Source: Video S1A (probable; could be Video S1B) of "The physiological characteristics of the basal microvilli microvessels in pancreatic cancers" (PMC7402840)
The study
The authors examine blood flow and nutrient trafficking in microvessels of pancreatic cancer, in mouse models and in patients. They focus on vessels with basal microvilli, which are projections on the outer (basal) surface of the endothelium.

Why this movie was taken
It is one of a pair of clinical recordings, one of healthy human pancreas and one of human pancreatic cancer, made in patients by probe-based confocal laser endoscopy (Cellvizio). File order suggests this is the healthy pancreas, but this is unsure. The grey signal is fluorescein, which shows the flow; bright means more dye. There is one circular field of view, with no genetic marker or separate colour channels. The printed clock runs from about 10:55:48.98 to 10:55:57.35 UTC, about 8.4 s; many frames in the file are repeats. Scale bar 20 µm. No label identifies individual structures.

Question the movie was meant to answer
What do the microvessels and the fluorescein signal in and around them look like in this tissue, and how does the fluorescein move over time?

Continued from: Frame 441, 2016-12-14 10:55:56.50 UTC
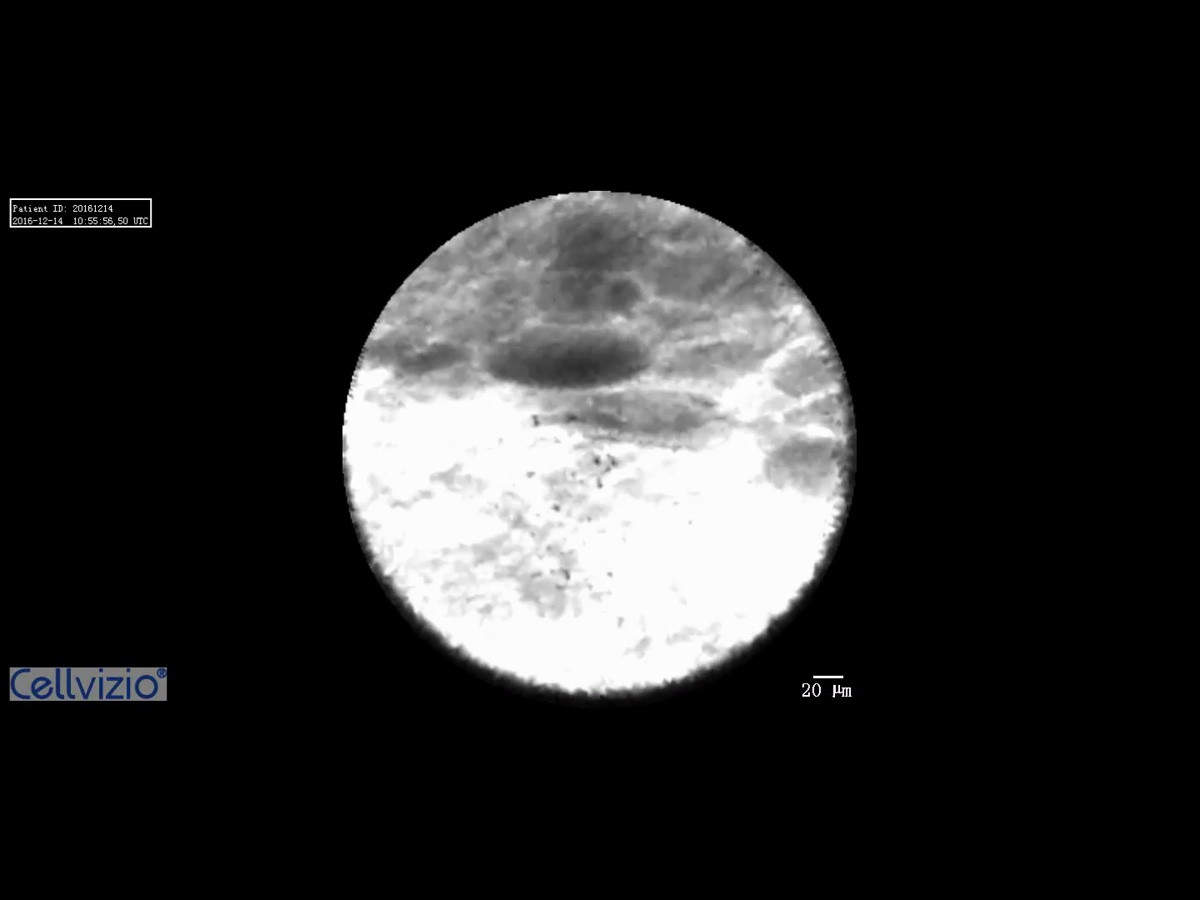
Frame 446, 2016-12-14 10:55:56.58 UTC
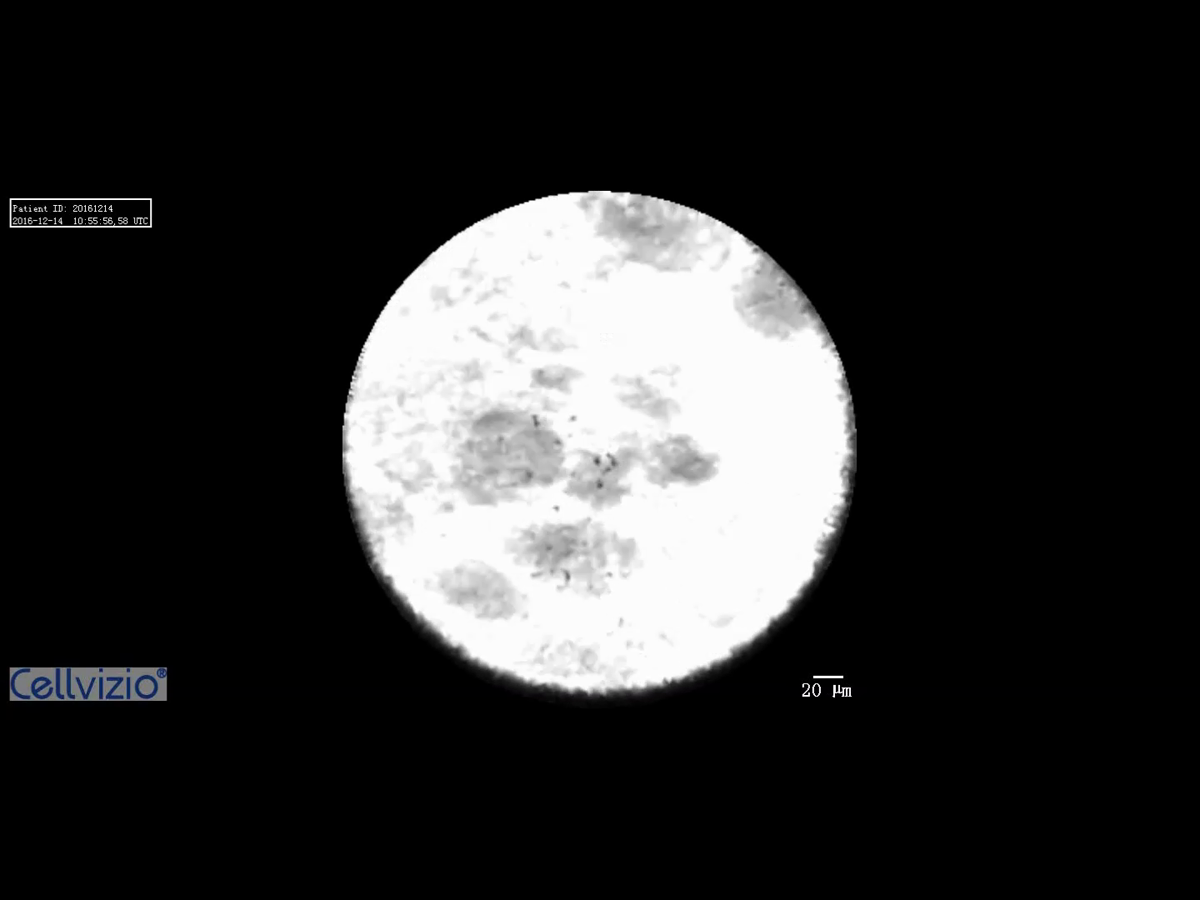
The pancreas is still being carried or tilted under the probe, and within 0.08 s a dye-rich zone spans nearly the whole 340 µm field. No graded dye front appears, so new tissue or a new plane has arrived rather than a burst of leakage. Two dye-poor bodies at the far margin may be the border lobules carried about 110 µm, but their altered shapes make the match tentative.

Dye-poor islands roughly 35–85 µm long now stand apart within this zone, making a single vessel lumen less likely. They are far larger than red cells and probably are acini or small acinar groups, although clotted cells or fat remain possible. I therefore lean further toward fluorescein pooled in loose interstitium, or in a fluid film between probe and tissue.

The islands are rounder than the flattened lobules seen just before, perhaps because motion during the scan is slower. Saturation hides any vessel walls, so neither perfusion nor leakage can be judged.

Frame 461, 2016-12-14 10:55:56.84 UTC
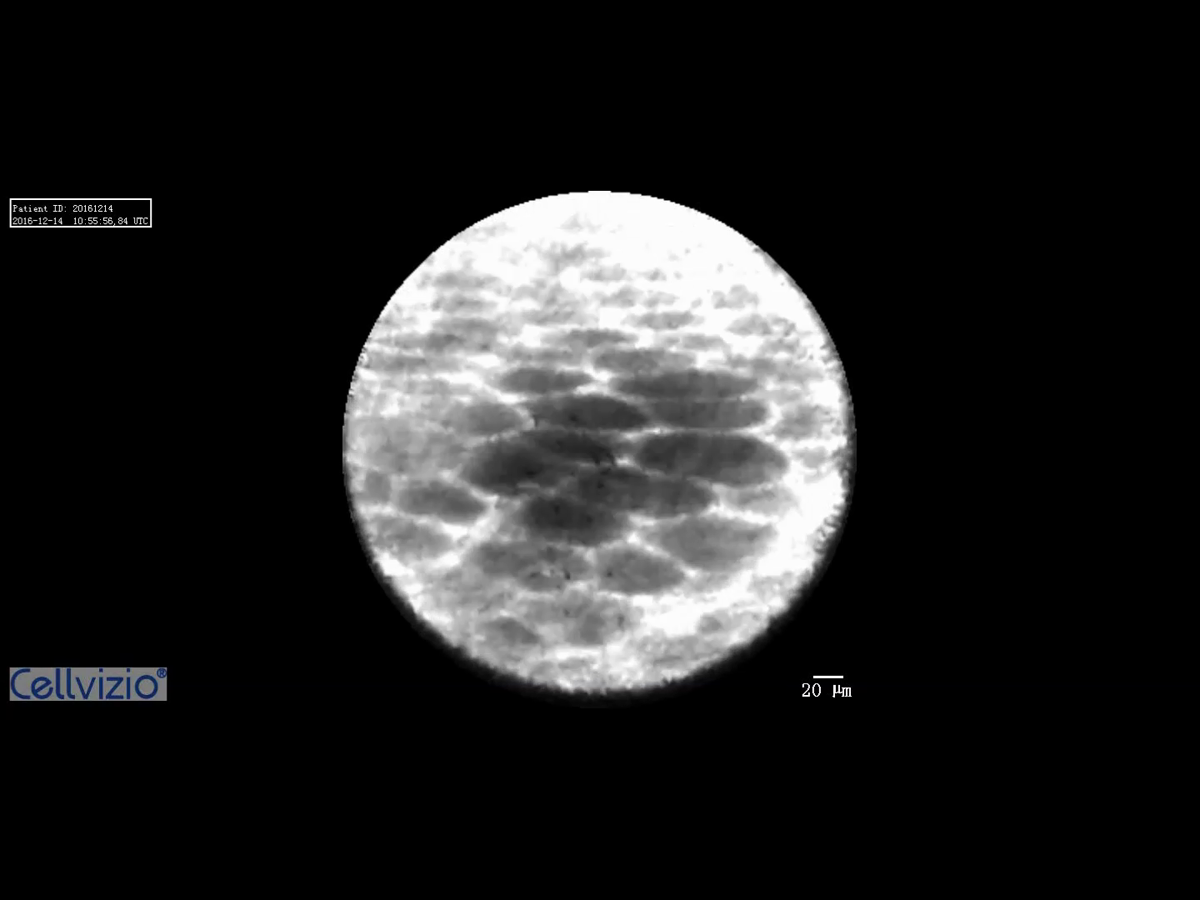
The pancreas is still moving under the probe, and a tightly packed field of dye-poor bodies replaces the dye-rich zone. Isolated islands at 56.58 s give way to larger ones at 56.67 s, many rows at 56.75 s, and a mesh with seams only several micrometres wide at 56.84 s. Dye clearance could not do this in 0.26 s. Tissue is probably moving into the focal plane, perhaps pressing a dye film or loose interstitial pool aside, since the bodies darken most in mid-field while the rim stays dye-rich.

Many bodies are about 55–100 µm long and 17–35 µm wide. Their shared flattening is probably scan distortion. With smooth, uniform interiors and no visible cell borders or central lumens, they fit fat cells at least as well as acini, so my lean toward acini now looks too strong.

The thin seams could hold interstitium or capillaries between cells, but no moving grains show perfusion.

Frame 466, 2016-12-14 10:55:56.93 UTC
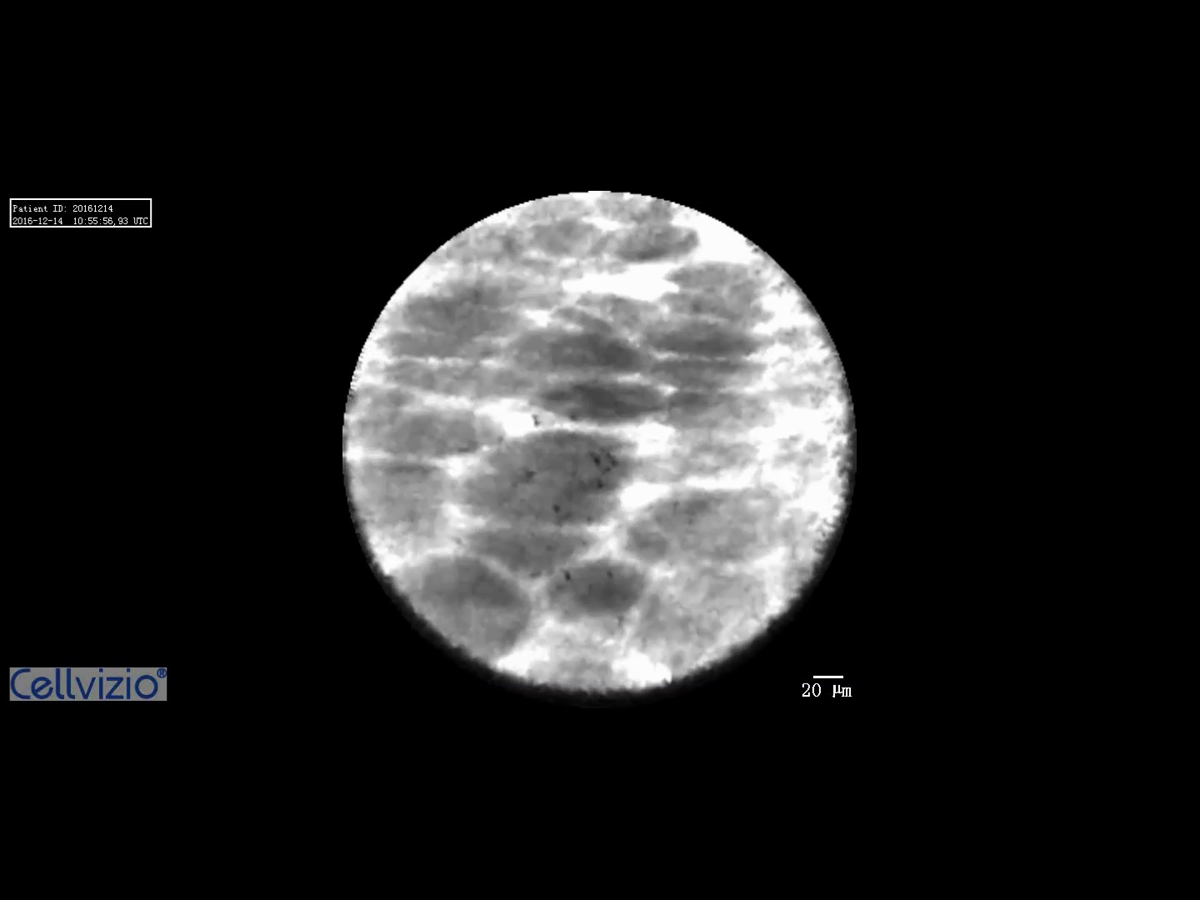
The pancreas is still moving under the probe, but probably slowing: within 0.09 s the rows of flattened bodies give way to larger, rounder ones in the lower half of the view. Cells or acini cannot reshape that fast, so this supports scan distortion as the cause of the flattening, although new tissue has also entered. The rounder bodies measure roughly 60–105 µm by 35–60 µm, probably closer to their true size.

That size fits large fat cells, or acini singly or in small groups. Their interiors are now paler and finely mottled, weakening my reading of smooth fat cells; lipid should exclude dye, though signal from above or below could veil it. Neither cell borders nor lumens are clear, so both identities stay open.

Fluorescein still fills the seams, widening into pockets about 15–20 µm across where bodies meet, probably interstitium or short vessel segments. The former dye-rich margin now shows bodies too, which suggests displacement rather than clearance. No vessel or flow can be followed.

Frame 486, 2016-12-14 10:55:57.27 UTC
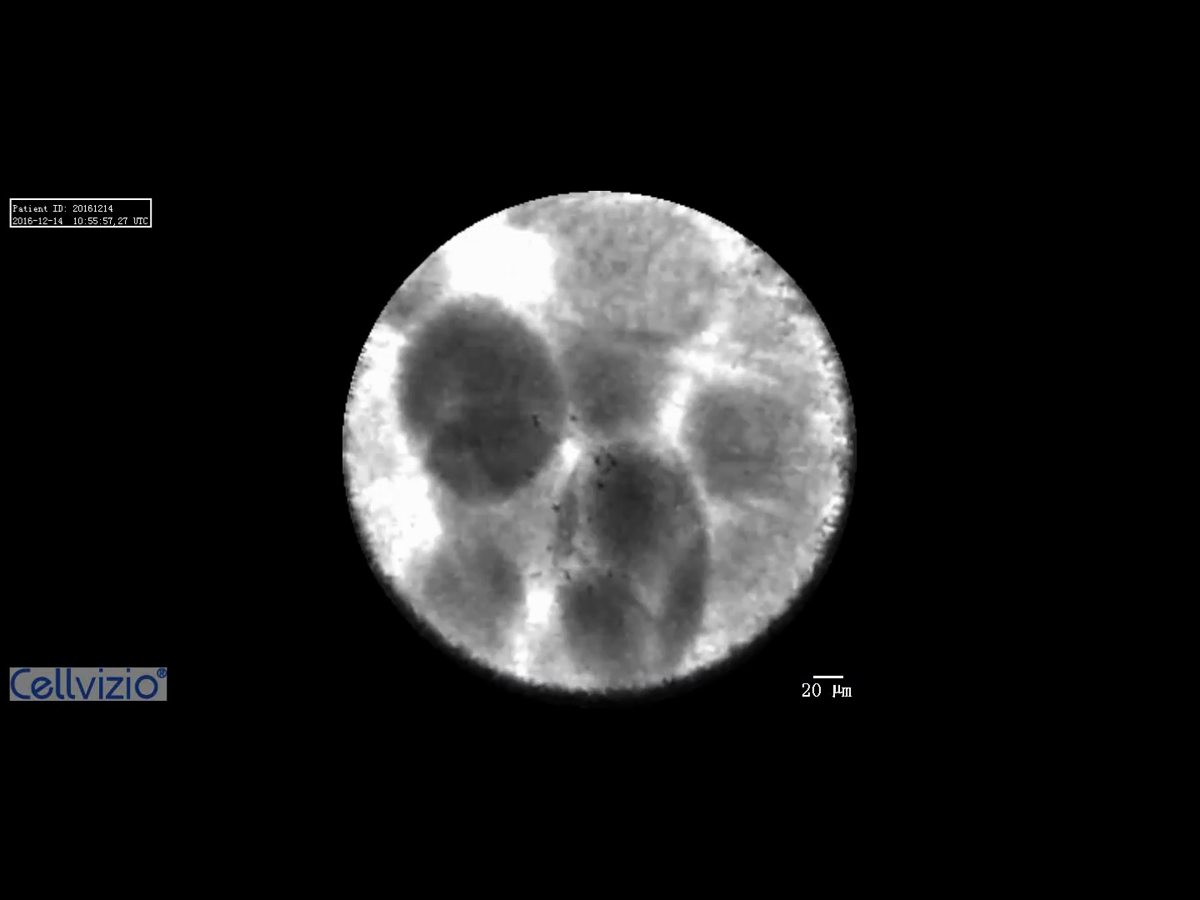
The pancreas slows almost to a halt under the probe, then moves off again, so dye-poor bodies show something close to their true form. Flattened at 56.93 s, the larger ones are nearly round at 57.01–57.18 s and 80–105 µm across, then stretch along the axis in which they had been compressed. In the last step the tissue travels roughly 70 µm, with its main movement opposite to the sweep at 56.7 s, so a reversal during the line scan explains the change, as breathing or heartbeat could drive; cells did not change shape.

One body can be followed through that step, keeping an internal pale seam and a small lens-shaped compartment at its side. These belong to the tissue. They could be contact facets and overlaps between fat cells, or seams between grouped acini. Smooth spherical outlines and a size exceeding typical single acini now tip me modestly toward fat; human visceral fat cells average about 53 µm in sections, with the largest tenth above about 86 µm (PMC8380540), so these would be large ones. That corrects my earlier acinar lean for this region.

Fluorescein stays outside, in seams and wide pockets that are probably interstitium. No vessel or blood cell can be traced, and no leakage front appears.

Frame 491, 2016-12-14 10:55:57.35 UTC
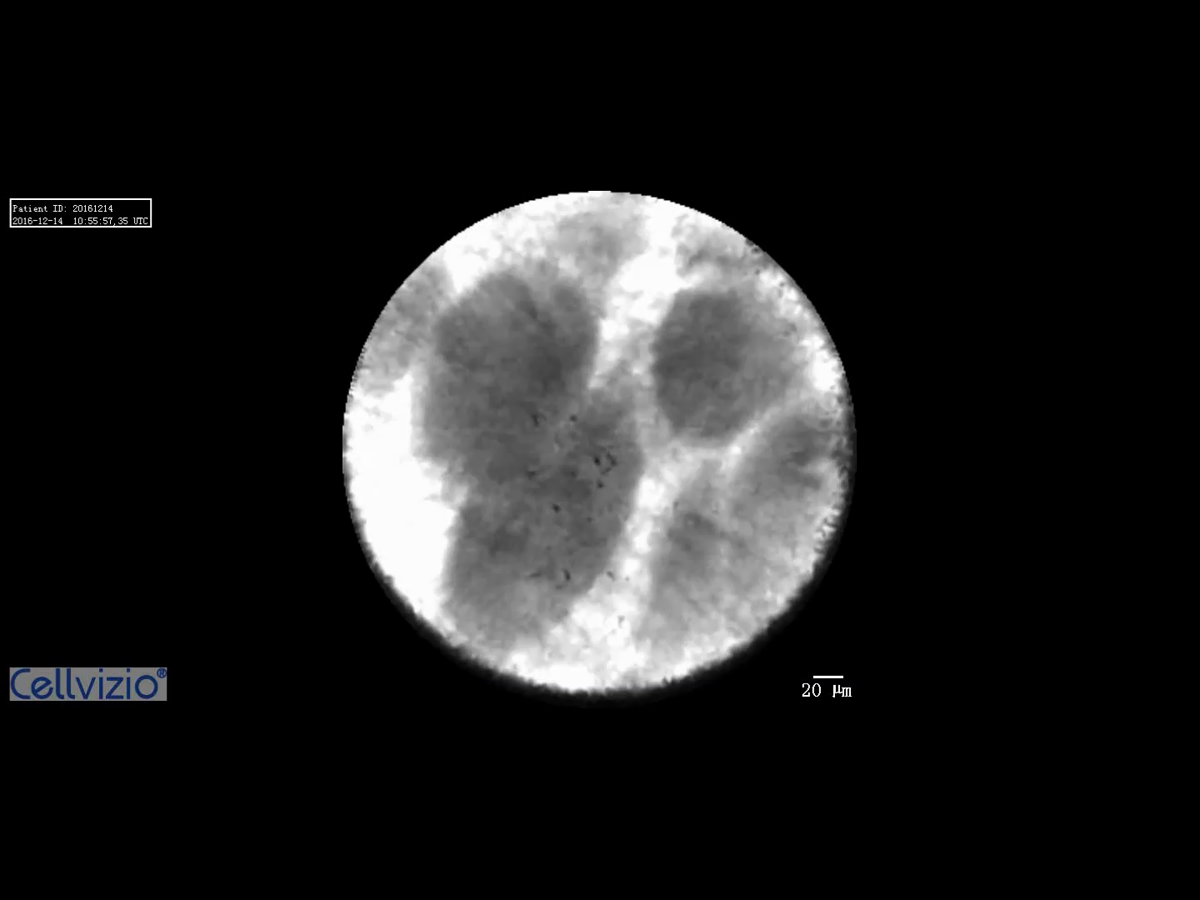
The pancreas is still moving under the probe, and within 0.08 s the smooth, round bodies give way to larger, lobed, dye-poor compartments. The largest is roughly 250 µm long and 115 µm wide, notched on both sides. Cells cannot merge that fast, so new tissue or a new plane has arrived, with jagged margins suggesting motion during the scan.

This compartment's mottled interior and lobed outline fit grouped acini better than single fat cells, so my lean toward fat should stay limited to the round bodies just before. Faint internal seams could still mark packed fat cells.

Fluorescein fills a septum about 25–45 µm wide along much of its length, with a narrower arm passing between neighbouring lobules. Its uneven width and lack of clear walls favour interstitium, though vessels may run inside it.

The recording ends with dye confined mainly to vessels and septa, but without measurable flow or proven leakage.

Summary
Pancreatic tissue, probably healthy exocrine pancreas, is supplied by vessels running between lobules, and fluorescein reports their plasma and the interstitium it leaks into. The dye had already arrived at 48.98 s, filling septa around large dye-poor compartments, probably grouped acini, though fat is possible. Until about 50.9 s the whole view dimmed by about a quarter without a front, lobules included, more like bleaching, a depth change or display scaling than dye clearance. A vessel about 45 µm wide, probably a venule or arteriole, came into the optical plane at 51.63 s with a 20–25 µm side vessel. Its grainy lumen changed between views, consistent with red cells moving in labelled plasma, although part of the pattern travelled with the wall. From about 52.9 to 55.0 s the tissue nearly settled, and interstitium stayed dye-filled and lobules dye-poor, so dye distribution was near steady. Both vessels returned around 55.8–56.1 s, far outshining the interstitium. The tissue then swept rapidly under the probe, bringing in a dye-rich zone (56.50–56.58 s), packed bodies (from 56.8 s, round at 57.01–57.18 s) and lobed compartments (57.35 s). Breathing, heartbeat or hand movement probably caused most changes; no vascular response or new leakage was shown.

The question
The movie answers partly. It shows vessel form best at 51.6–52.2 and 55.8–56.1 s: smooth-edged, dye-rich tubes between lobules, with grainy lumens suggesting blood cells. Narrower strands, as at 56.24 s, are only capillary candidates. Fluorescein also fills the septa, so it has probably leaked earlier, but lobule interiors stay darker throughout.

Dye movement is not resolved. Its first passage is missing, no front or individual cell can be followed, and tissue motion and saturation hide speed, direction and leakage rate. The quiet period (52.9–55.0 s) shows only no obvious redistribution. Basal microvilli cannot be resolved. The companion recording, dated five days earlier under another patient number, shows a broad dye-poor core edged by mottled, diffuse dye, with no smooth-walled tube in the views sampled. That contrast fits this tissue being the healthy one, but neither file is labelled and one patient each cannot separate tumour from sampling.

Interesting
1. The dark seam between side vessel and trunk at 51.6–52.2 s shrinks to a shallow dip at 55.98–56.16 s. They could be a true branch seen in a better plane, or an arteriole and venule lying together with glow bridging their walls. Confidence in a junction is moderate to low. Depth-resolved imaging of a stabilised field, with dye arrival timed in each vessel, would separate these.

2. Vessels outshine septa, while septa outshine lobules (55.98 s). Protein-bound dye may remain in plasma while free dye enters interstitium and penetrates lobules poorly. The pattern is clear, but its cause is uncertain because saturation and depth affect brightness. Imaging from injection onward, comparing fluorescein with a large dextran in animals, would test it.

3. Smooth, round, dye-poor bodies 80–105 µm across (57.01–57.18 s) differ from the lobed compartments at 57.35 s. They may be fat cells beside acinar groups, relevant to fatty infiltration or simply fat around the pancreas; they would be large for human visceral fat cells (PMC8380540). Confidence is modest. Matched biopsy with perilipin and amylase staining could identify both.

